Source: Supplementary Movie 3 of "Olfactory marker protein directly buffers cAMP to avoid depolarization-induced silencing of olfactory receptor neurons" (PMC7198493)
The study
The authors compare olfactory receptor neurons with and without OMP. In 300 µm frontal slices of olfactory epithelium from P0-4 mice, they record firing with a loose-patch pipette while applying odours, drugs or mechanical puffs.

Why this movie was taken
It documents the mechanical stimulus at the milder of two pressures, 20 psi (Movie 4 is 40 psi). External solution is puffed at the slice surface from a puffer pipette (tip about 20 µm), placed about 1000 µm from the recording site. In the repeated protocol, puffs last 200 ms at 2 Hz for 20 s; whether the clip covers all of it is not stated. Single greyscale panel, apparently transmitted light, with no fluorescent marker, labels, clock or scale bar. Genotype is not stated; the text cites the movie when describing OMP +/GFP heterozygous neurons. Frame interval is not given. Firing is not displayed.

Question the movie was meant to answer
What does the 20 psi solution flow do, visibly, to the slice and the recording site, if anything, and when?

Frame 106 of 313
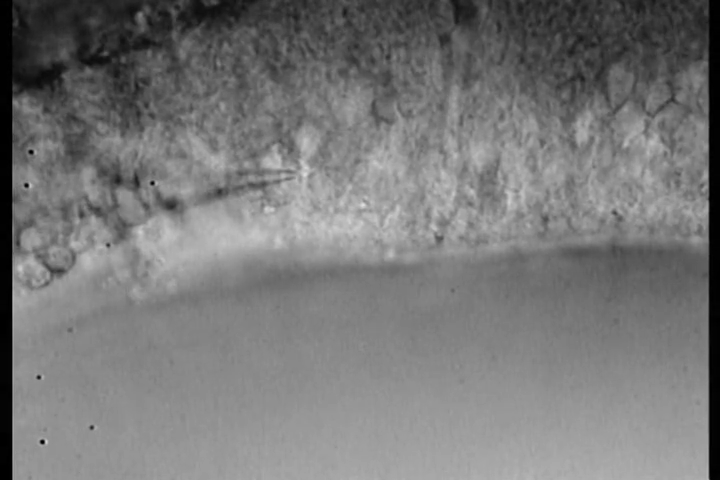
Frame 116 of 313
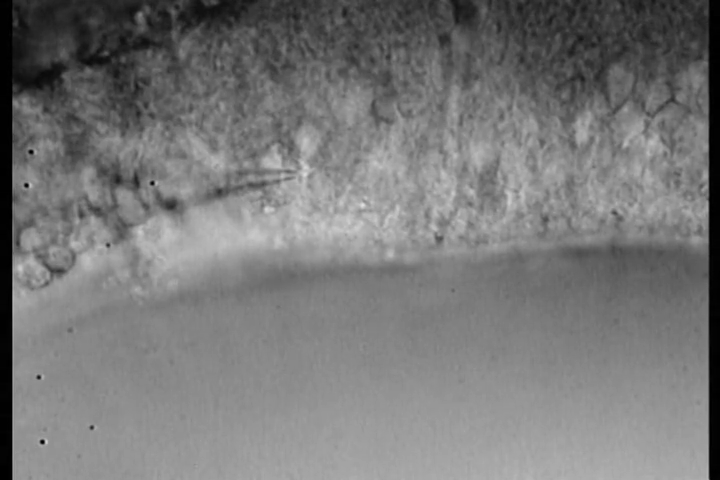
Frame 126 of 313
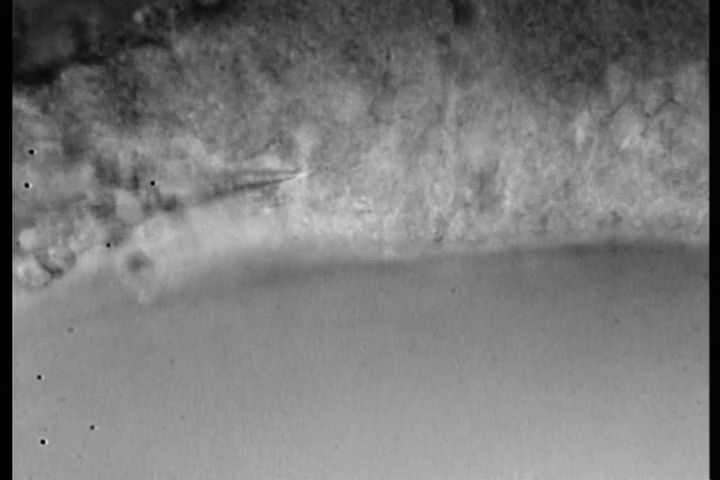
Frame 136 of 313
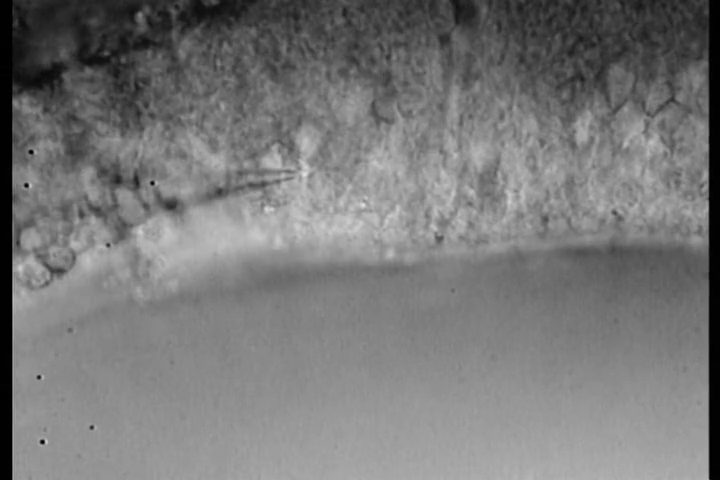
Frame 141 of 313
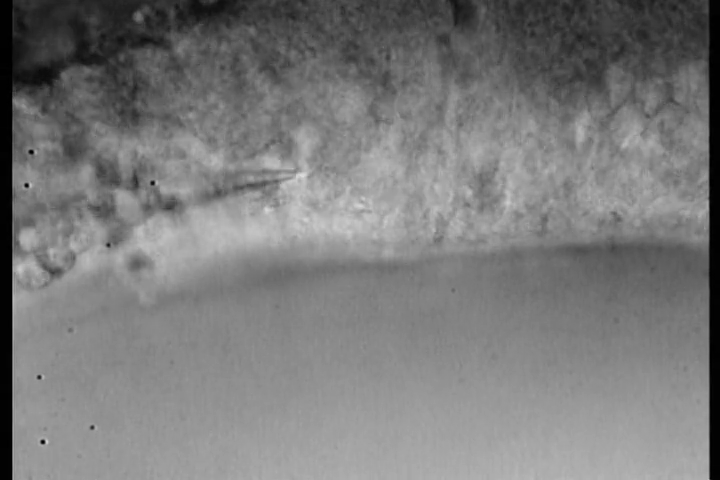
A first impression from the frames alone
The recording pipette stays sharp while all tissue leaves focus, so the electrode and slice move relative to each other. Seen: at frame 125 the tip keeps a crisp outline while cell borders, rounded cells, free edge and the bright cells at the tip dissolve. A focus change of the objective should have blurred the pipette too. Inference: either flow deflects the slice, or the chamber or slice support jumps relative to an independently mounted pipette. Both would strain a loose seal and the soma at the same moment as any ciliary stimulus, so firing locked to the puff need not come only from cilia. The smaller sideways shift of the rounded cells and the lag of the edge clump suggest some local deformation beyond a rigid jump.

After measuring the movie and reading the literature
Fluid puffs push tissue away from recording electrode
In all 12 fluid puffs filmed, the tissue slice is knocked out of focus while the recording electrode stays sharp, so tissue and electrode briefly move relative to each other, although the paper's drug tests suggest this is not the main reason the neurons change their firing.

What cannot be tested comes first: the film has no scale, focus calibration or electrical trace, and there is no puff aimed away from the slice.

The observation holds and is broader than frame 125. In Movie 3 all six puffs, 15 frames apart, drop tissue detail to 0.39-0.45 of baseline at onset while the pipette-tip box stays at 0.98-1.01; in 277 quiet frames tissue never falls below 0.98. Dust specks stay at 0.98-0.99, and no random tissue box exceeds 0.64. Movie 4, at 40 psi and apparently the same field, repeats it in six of six, more strongly (tissue 0.16-0.22). These are 12 events, probably in one slice.

Some measurements qualify this. On the second and third frames the tip box also dips, to 0.83-0.92 in Movie 3; the upper glass wall appears displaced by up to 0.6 pixel at onset; and only the tip end, not the upstream shaft, keeps its contrast. Tissue shares these boxes. Local deformation is not upheld, because distant regions shift together by about 1-2 pixels during recovery.

So tissue and electrode tip move relative to each other. A downward push by the jet, aimed 23 degrees down from 400 um above, is the likeliest cause, but a jolt of the support would look similar. Refocus, refraction or a codec ghost would not spare the tip.

The step to firing is inference and only partly supported. Material beyond the tip blurs with the tissue, so the filmed pipette may not have been sealed to a cell. Under 20 psi puffs, adenylyl cyclase inhibitors removed the mean rate change in both genotypes while spikes continued, and phosphodiesterase inhibitors reversed the heterozygote response. Direct pulling on the contact should not depend on cAMP in this way. BPIPP samples are small, and cAMP dependence does not show that the strain acts on cilia. A 2 Hz 'Stim' spectral peak and one wavy baseline trace hint that something stimulus-related reaches the electrode, but pickup and motion cannot be separated. The authors found no mechanically insensitive neurons, which would fit a broad stimulus, but firing was not always timed with puffs, which speaks against simple strain-locking.

The passages and figures opened do not describe slice displacement. The nearest paper opened, PMC8427531, already notes epithelium movement under large fluid jets in the cochlea. What remains new is the count against a stationary electrode in an olfactory slice: a technical side-effect, useful when judging the stimulus, and not a challenge to the main result.

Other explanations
1. Objective or camera refocus: against, tip 0.98-1.01 with tissue 0.39-0.45, 6 of 6. For, the tip dips to 0.83-0.92 on the next two frames. <3%.
2. Refractive disturbance by the flow: against, it should degrade the pipette too, and sideways shifts follow. <3%.
3. Codec ghost of the pipette: against, newly uncovered shaft, tip-box correlation with the earlier frame only 0.71 at 40 psi, 12 of 12 repeats. <3%.
4. Jolt of chamber, weight or support: sharp onset and mostly uniform sideways shift fit; scaling with pressure fits both. About 20%.
5. Pipette not sealed to a cell when filmed: for, nothing stays sharp beyond the tip (0.33-0.40 at 20 psi, 0.22-0.31 at 40 psi); against, nothing direct. About 50%. Then the film shows no strain on a sealed soma.
6. Electrode-strain firing independent of cAMP as the main cause: against, inhibitors. For, only suggestive: wavy baseline under SQ during puffs and a 2 Hz 'Stim' peak. About 10%; a minor part is not excluded.

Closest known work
Nearest opened: PMC8427531 (by keyword). The largest fluid-jet pipettes (example 21 um) 'elicited a visually noticeable movement of the underlying epithelium (data not shown)', and a debris-related jet artefact made a false current adaptation. Same: a ~20 um jet moves an epithelium. Left as new: olfactory slice, and tissue compared with a stationary recording pipette, counted in 12 puffs.
PMC7198493 (source, opened): same movies, motion not described.
PMC12506969 (opened by keyword): mouse airflow detection, background only.
PMC4299258 (Connelly 2015) and PMC2227320 (id recalled for Grosmaitre 2007): not in the open collection, so not checked.
Ten searches found no description in olfactory slices.

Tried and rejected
No repeated frames by the difference threshold. First registration call failed on an argument; redone. Movie 4 sideways shifts of 9-12 px just after onset have correlations near zero and are not used. Tip position re-measured from the glass walls because the box shifts mix tissue and glass. Local deformation not upheld. Motion in um, downward sign and the sealed state of the filmed cell could not be measured.

